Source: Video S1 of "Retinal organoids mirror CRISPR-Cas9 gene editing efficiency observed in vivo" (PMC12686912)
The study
The authors deliver CRISPR-Cas9 tools against the human RHO gene to HEK293T cells (a human embryonic kidney line), human retinal organoids and humanized mouse retinas, and compare delivery and editing across these systems.

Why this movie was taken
It is the non-transfected control for a companion movie in which HEK293T cells receive GFP-tagged Cas9 ribonucleoprotein mixed with Lipofectamine 2000. Here the wells received only 25 µL of Opti-MEM medium, with no Cas9-GFP and no Lipofectamine. Cells were plated in 24-well plates at 100,000 per well 24 h earlier and kept at 37°C and 5% CO2 on the microscope. Single panel, greyscale transmitted-light view, 20× objective; no fluorescent marker was added to these cells. Images were taken every 15 min; the printed clock runs from 0 h 45 min to 42 h 0 min, and imaging began 45 min after the addition. Scale bar 50 µm.

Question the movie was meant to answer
How do HEK293T cells in a flat culture behave over this period when no editing complexes are added?

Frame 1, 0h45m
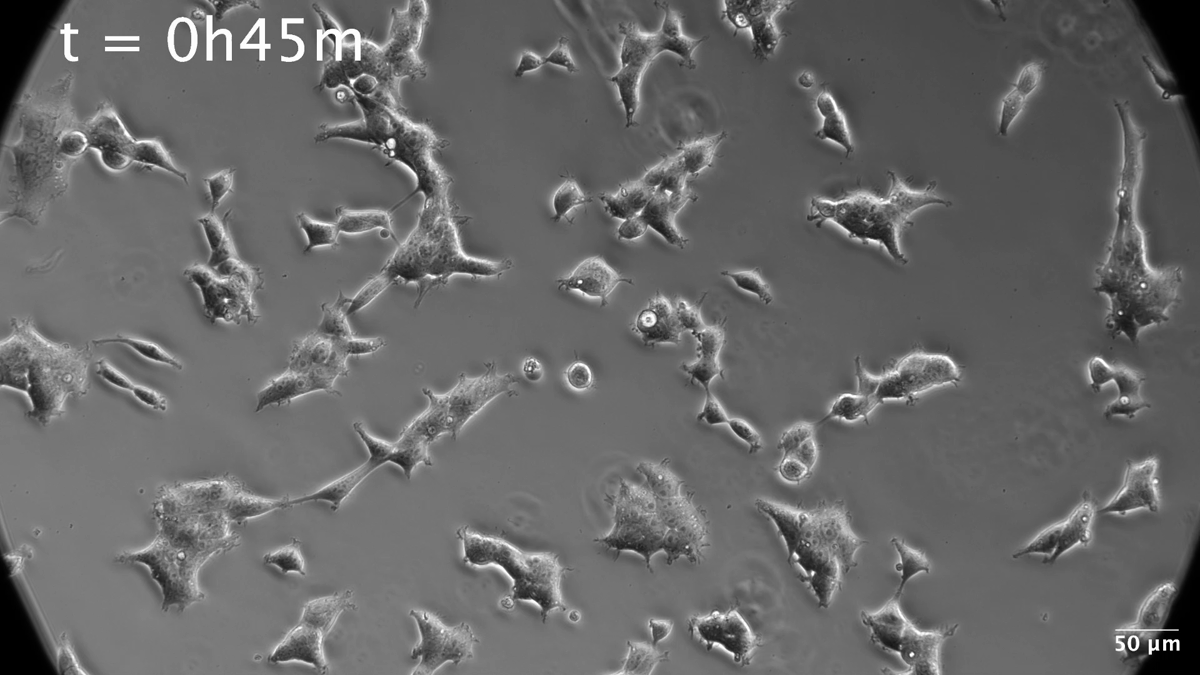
HEK293T cells are an adherent, immortalised epithelial-like line from human embryonic kidney, carrying SV40 large T antigen. They hold the substrate through integrin adhesions, push out actin-driven lamellipodia and filopodia, and bind each other through cadherin junctions, so they usually grow as islands; in culture they typically divide about once a day, rounding up at mitosis. This well received only Opti-MEM, so the movie probes how far spreading, migration, division and spontaneous death go without Cas9 or lipid, the baseline against which any toxicity or growth delay in the transfected wells must be judged.

About a day after plating, the cells have attached and spread but remain sparse, with much bare substrate between them. Most sit in small islands or chains, probably from sister cells staying together and neighbours adhering on contact. Short spikes fringe the island margins, and some cells stretch long, tapered processes, including one reaching far from its island in the close-up and others bridging neighbouring groups, which suggests cells under tension between separate adhesions. A few are round and bright-edged, as phase contrast renders thick, weakly attached cells; they could be mitotic, dying or not yet spread, and only later frames can tell. The population looks largely healthy, with room to grow.

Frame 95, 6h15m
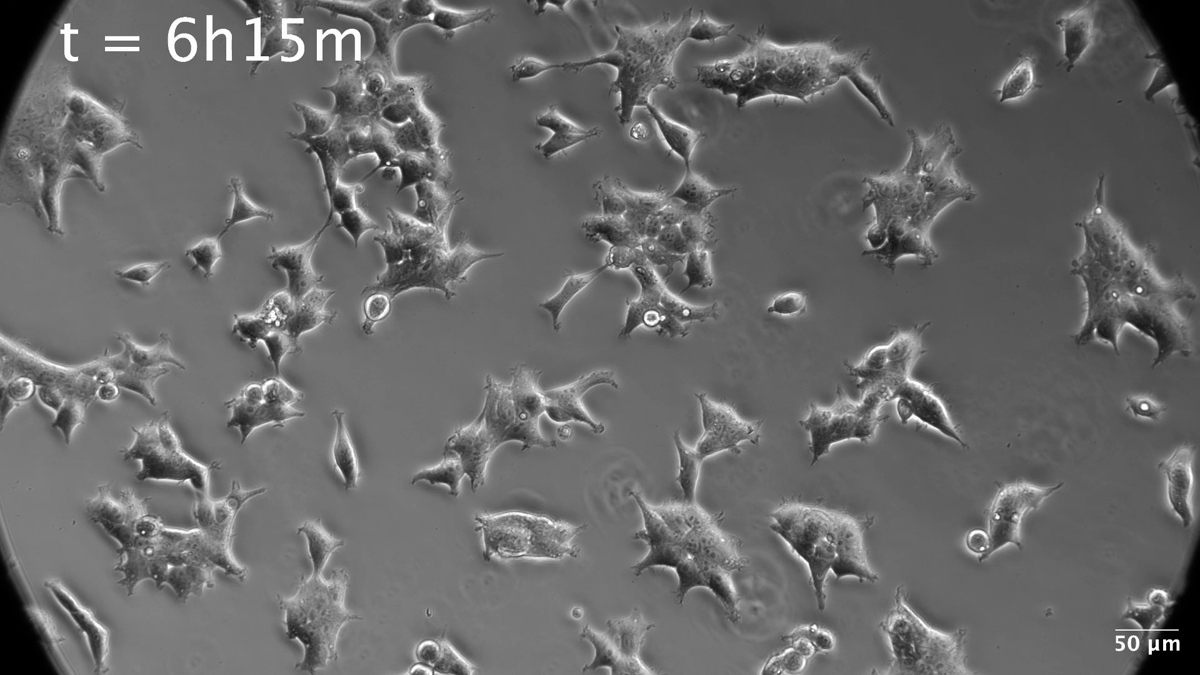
The cells are remodelling their islands while dividing, with adhesion and traction balanced enough for groups to join, split and change shape within hours. The upper central island and the nearby chain met and consolidated by about 4h30m, probably through cadherin contacts, whereas the thread to the lower-left island parted at about 2h45m. The long process of the far-right island thinned to a thread that held until 6h0m and was gone by 6h15m, as expected if its distant adhesion failed and actomyosin tension pulled it in.

One of the ambiguous round cells was mitotic: it became a touching pair by 1h30m, and flattened cells occupied its place by 2h0m. A spread neighbour rounded up and likewise formed a pair over this period, so division is continuing without added reagents. A small bright sphere instead stayed round and was carried along with the central island, more consistent with a dead cell or debris.

In the group left of centre, a spread cell collapsed into a granular, blebbed mass by 5h45m and had not recovered by 6h15m, which suggests spontaneous apoptosis. Open substrate remains, and there is no sign of widespread death.

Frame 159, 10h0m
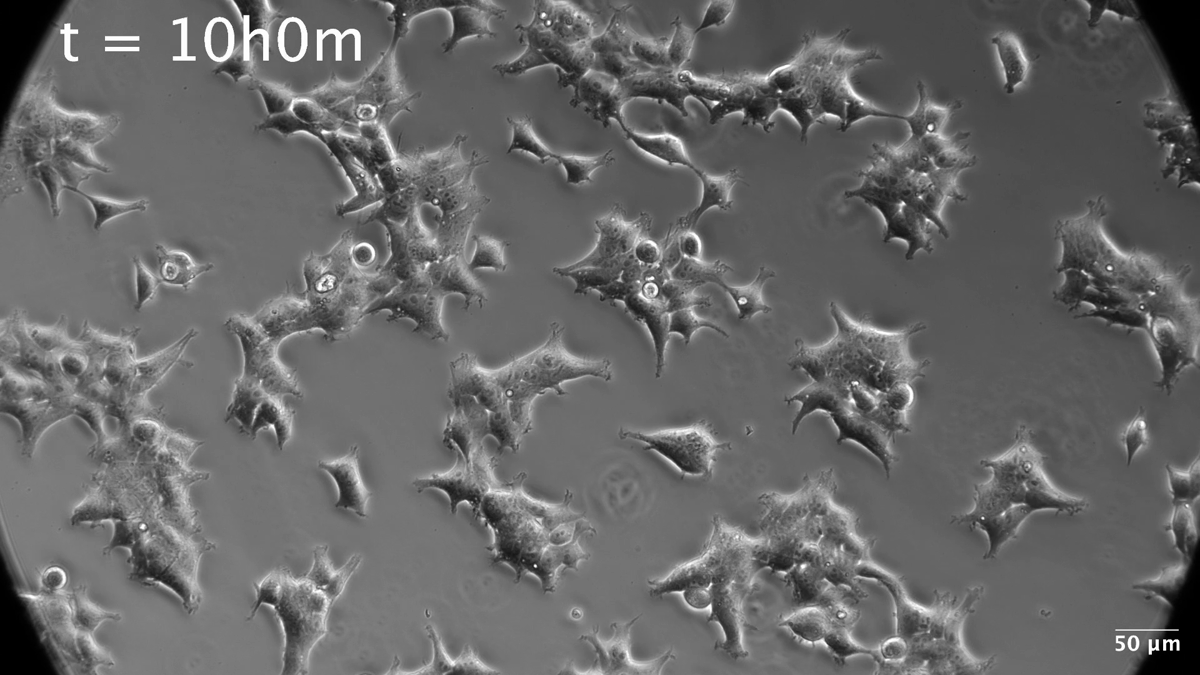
The HEK293T cells are condensing from scattered groups into fewer, larger islands, mainly by migrating into contact and then adhering. The two top-central groups formed one chain by about 7h30m, the left-edge island joined the group below it by 8h45m, and lower-central groups had merged by 9h45m. Spiky fringes remain on free edges, so these edges are probably still probing and pulling on the substrate.

Individual cells also change partners: a spindle-shaped cell lost its thin tether to the central island by 8h0m, reached the island below by 8h45m and was incorporated by 9h30m. Cell–cell bonds evidently remain reversible, with traction able to break weak ones.

At left, two isolated cells joined by a strand both rounded by 8h30m, formed a cluster of about four bodies by 9h15m and were largely respread by 10h0m, so these neighbours, perhaps sisters, probably divided together. New round cells on the central island may be mitotic, but its older bright sphere persists unchanged, strengthening the dead-cell or debris reading. The mass left by the earlier collapsed cell has compacted into a bright body that still rides on its living neighbours, as a corpse would.

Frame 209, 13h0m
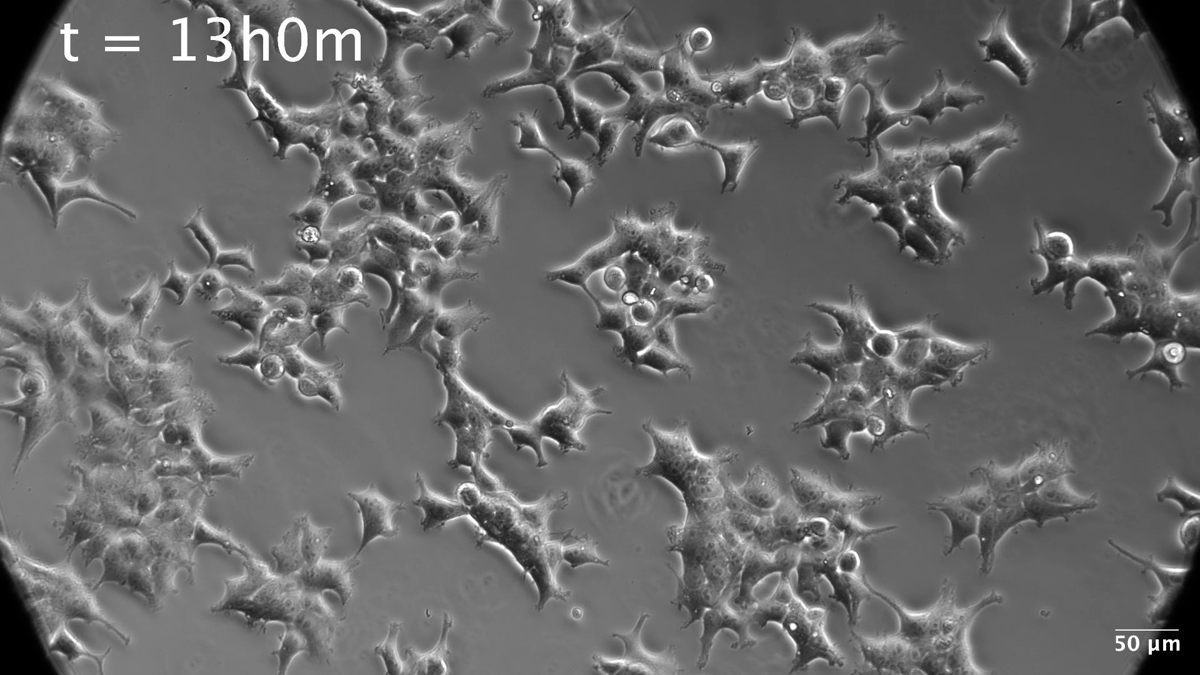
The HEK293T cells are proliferating while continuing to knit islands together. At the right end of the upper chain, a cell rounded by 10h30m, became a touching pair by 11h0m and had respread by 11h30m. This is the expected mitotic sequence: adhesions are dismantled and cortical tension rises, then the daughters re-adhere. The two round cells noted on the central island flattened by 11h0m, favouring mitosis, while the older bright sphere still persists. Several islands now hold new round cells, probably including more divisions.

A lone cell joined the lower-central island by about 11h30m, when the upper-left island also linked to the group below it. Yet the cell bridge above the central island broke by about 12h0m. The outlying cell on that island's long tether left its outpost between 12h0m and 12h15m, when a round cell appeared at the island edge; this became a touching pair by 12h45m. The outlying cell was therefore probably reeled in as it gave up its adhesions to divide.

One isolated cell at far right stayed round and bright from 11h30m and ended against the nearby island. That is rather long for mitosis and may mean failing adhesion or death, but such cells remain rare.

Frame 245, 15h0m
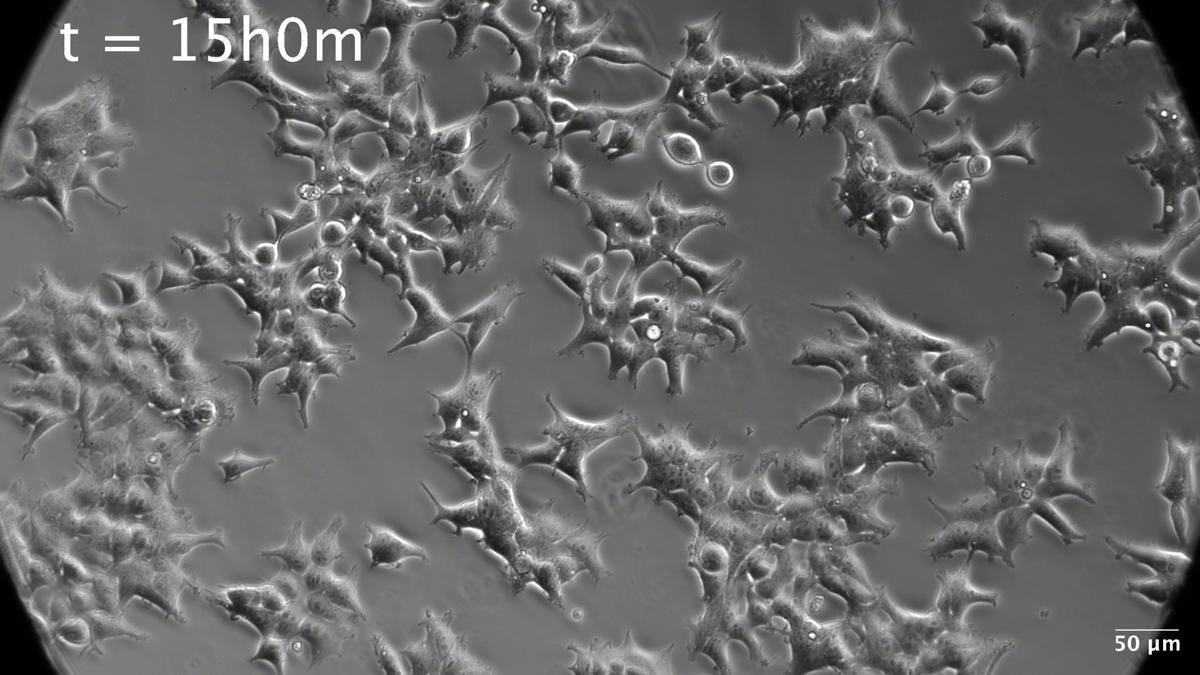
The HEK293T cells keep dividing quickly, and the main event is the return of rounded cells to the substrate. The round cells at the right end of the upper chain and inside the central island had largely flattened by 14h0m. Another at the central island's lower margin rounded by 13h15m, trailing a thin retraction fibre, and had respread by 14h0m. On the tip of the far-right island that faces the centre, a round cell became a pair at 13h30m and flattened by 14h0m.

The formerly isolated cell against the same island's lower edge behaves differently: after about three and a half hours it is still round, bright and granular, with a small bright bleb beside it. That is too long for the divisions seen here, so arrest or dying is now more likely.

Below the upper chain, two spread cells joined by a thin strand both rounded between 14h30m and 14h45m. They may be sisters entering mitosis together, though shared detachment is possible.

The central island spread into a looser lattice around its persistent bright sphere. By about 15h0m the upper chain had reached the island below its right end, and the right-central and lower-central islands had touched. Cells there are probably closing gaps through both proliferation and spreading.

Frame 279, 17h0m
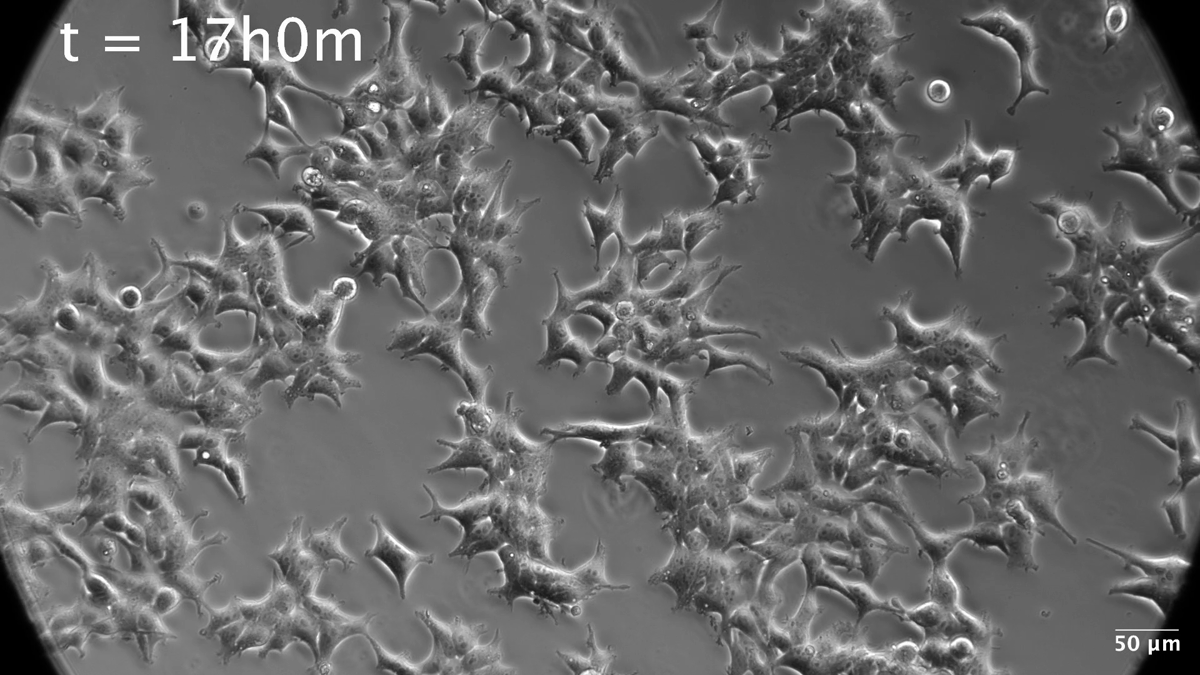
The HEK293T cells are still dividing quickly, and the daughters thicken the islands where they respread. Two cells on the lower edge of the upper chain were round at 15h45m, each was a touching pair by 16h0m, and they were flattening by 16h30m. Of the two tethered round cells beside them, the smaller was a pair at 15h30m and respreading by 15h45m, while the larger elongated at 16h0m and was a pair by 16h30m. Both were therefore mitotic: they rounded within the same 15 min but divided roughly 45 min apart.

Weak links are also becoming sturdy ones. The thin tether between the upper-left island and the group below was a broad cell bridge by 16h30m, after a cell at the junction rounded and respread, probably with cadherin contacts reinforced under tension. By then the central island also reached the lower-central one.

The round cell that had drifted against the far-right island broke into bright fragments at 16h0m after more than four hours rounded, so it most likely died, by apoptosis from its appearance. The central island's old bright sphere fragmented at the same time and was then no longer recognisable. A round cell at the left group's tip has persisted since about 15h30m, its fate unclear.

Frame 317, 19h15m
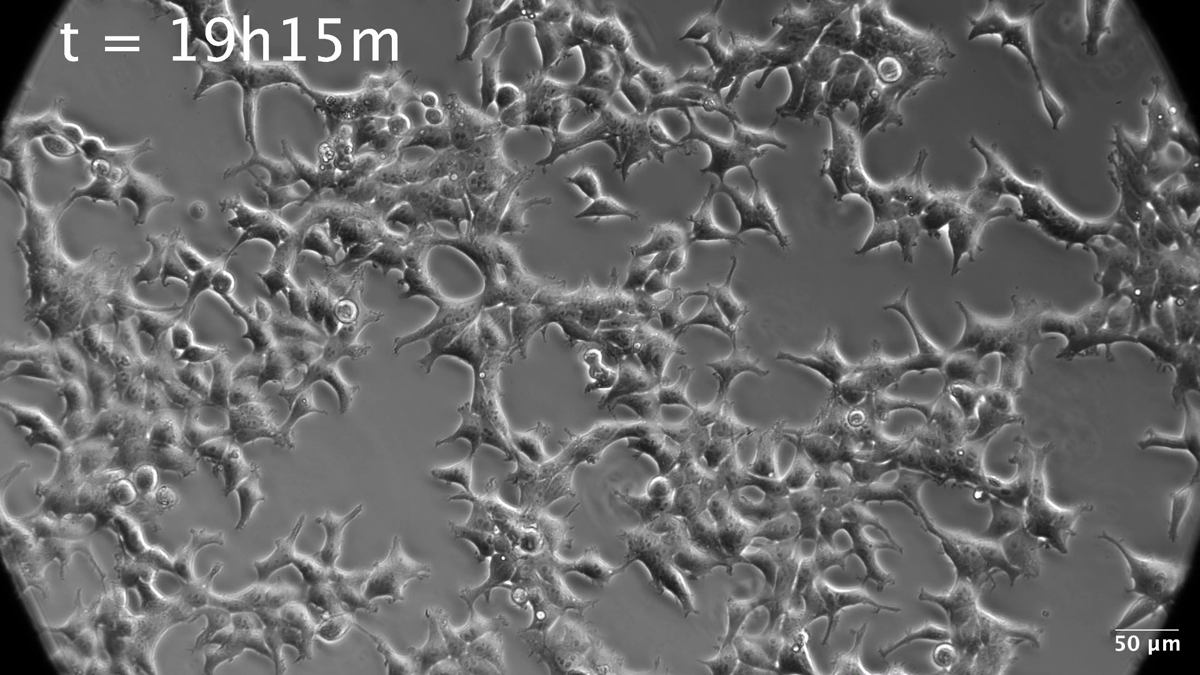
The HEK293T islands are now joining into a continuous network, with new links forming faster than old ones fail. The central island sent out an arm that reached the cell column on its left by 18h30m, and this had become a broad, multicellular bridge by 19h15m, probably as cadherin contacts recruited neighbours. By 18h45m the upper-left island had also joined the group below it through a long column, and both right-hand groups had reached the far-right island. One of these bridges followed a probable division: a cell at the chain's tip rounded by 17h45m, looked paired at 18h0m, and had respread by 18h30m. Where the column closes around bare substrate, the gap became a smooth oval, suggesting tension along its rim.

Some cells are not following the mitotic pattern. The round cell at the left group's tip has persisted for nearly four hours, with small blebs on its surface, so arrest or failing adhesion now seems more likely than a normal division. A granular round cell on the upper-left island broke into a lobed cluster by 19h15m, suggesting spontaneous apoptosis, but such cells remain rare.

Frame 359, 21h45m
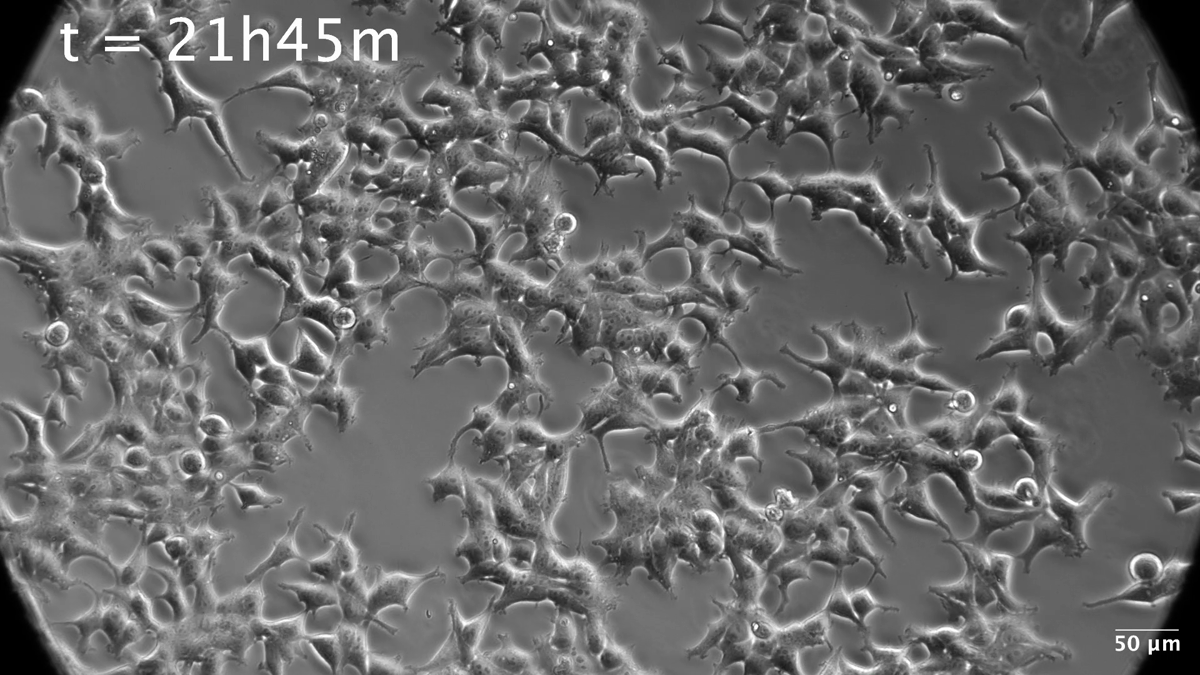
The HEK293T network is still being remodelled, and my earlier picture of links steadily outpacing breaks was too simple: by 21h45m the far-right island had lost its bridges to both neighbouring groups, while the upper-right chain had gained a link to the upper chain. Traction probably redistributes through these narrow bridges, breaking some as others strengthen.

Division continues. Two cells at the upper-left island's edge were round at 19h45m, at least one looked paired at 20h0m, and both had flattened by 20h15m. Another cell within the island elongated at 20h15m and had respread by 20h45m. In the open space above the central island, a detached cell couple produced round pairs twice: one at 20h30m that partly respread, and a dumbbell at 21h30m that landed on the island edge with one blebbing lobe. Two successive divisions, perhaps of sisters, fit this best. Several new round cells dot the left and right groups, many probably mitotic.

The left group's tip cell remains round after more than six hours, making normal mitosis unlikely; arrest or dying is plausible. The fragmented cell on the upper-left island became a granular patch over its neighbours by 20h45m, possibly through engulfment. Such losses remain few.

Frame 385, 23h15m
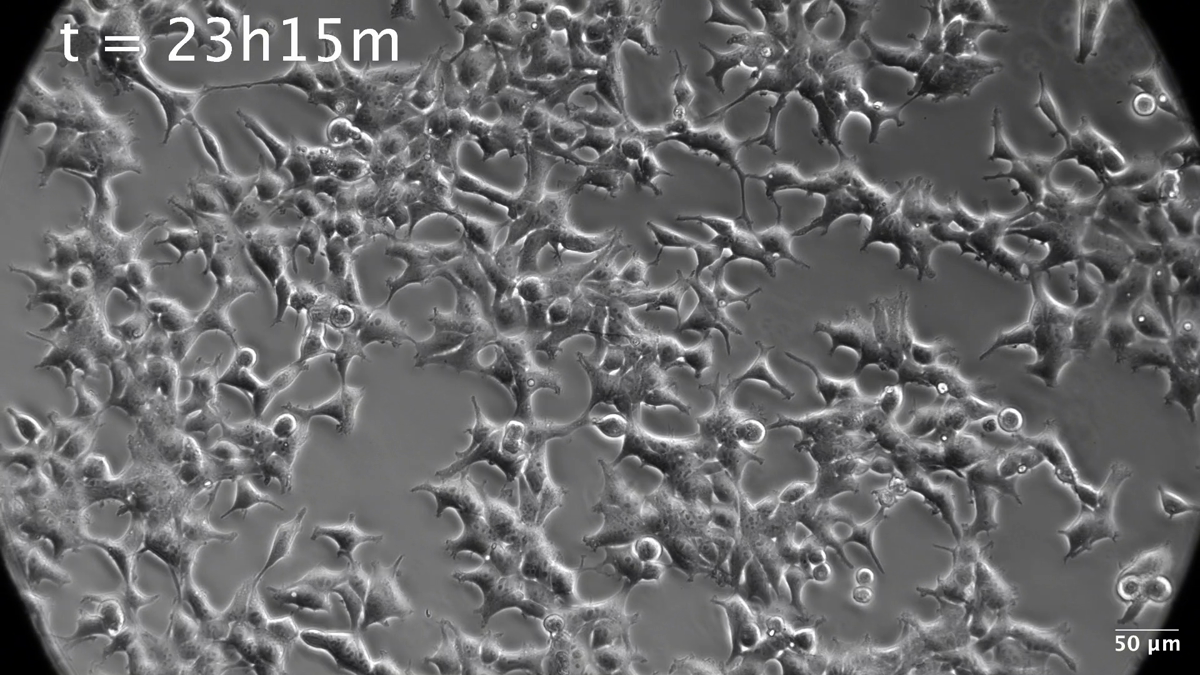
The HEK293T cells are spending this interval on division and on pulling the network into new shapes. Below the right-central island, two round cells were side by side by 22h45m; each had become a touching pair by 23h15m, so two neighbours probably divided together. At the far-right corner, a cell that was round at 21h45m blebbed at 22h0m and was a pair by 22h15m. As its daughters settled, a large neighbour took on a dumbbell shape about 40 µm long at 23h0m and was a touching pair by 23h15m, each half about 20 µm across. Such size suggests a parent with extra DNA.

The right-central island's upper margin pushed out a ridged, comb-like sheet, gaining roughly 20 µm by 22h30m and then holding. Actin-driven protrusion anchored by new adhesions, with tension along the ridges, would explain this. The upper-right chain has rejoined the far-right island, so the earlier break was temporary, whereas the left-edge island has pulled inward and lost its thin outer rim.

Beside the right-central island, a granular cluster occupies the place of a round cell seen at 23h0m, suggesting another death, although a blebbing division is possible. Losses still look few.

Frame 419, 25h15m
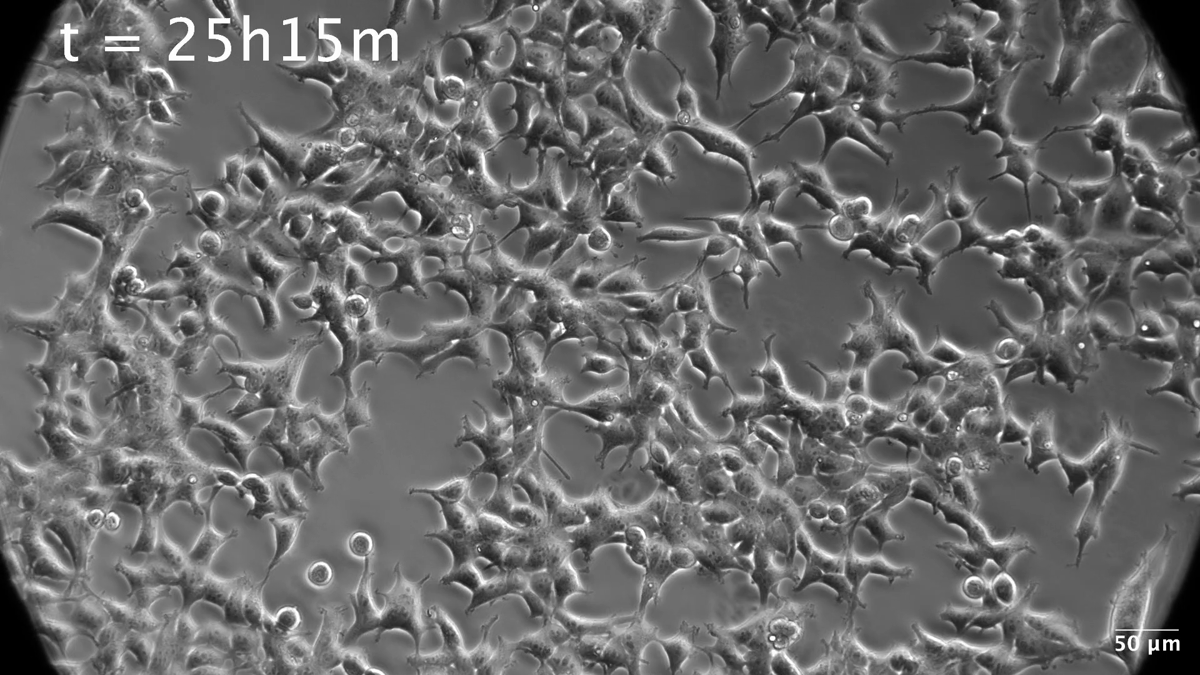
The HEK293T cells are packing the established network more densely, as daughters respread and loose cells join. A cell at the margin of a bare gap stayed round from about 22h30m to 24h15m, became a ruffled, blebbed cluster at 24h30m, showed two round daughters at 24h45m and had flattened by 25h0m. This is a slow mitosis ending in vigorous cortical blebbing, as relaxing daughters often show. The granular cluster noted beside the right-central island gave way to spread cells within about half an hour, so a blebbing division now seems likelier than the death I suggested.

The far-right corner pair gained a smaller third lobe at 23h30m and respread by 24h0m. The third lobe may be a large bleb, or a third daughter if this big cell divided in a multipolar way. The triangular lone cell reached the island below by 24h30m. Meanwhile the comb-like sheet narrowed as a cell on its flank rounded, probably because that cell released its adhesions.

A lower cell that was round at 24h30m became granular by 24h45m and remained lobed at 25h15m, perhaps dying, perhaps a slow blebbing division. Such cells are still rare.

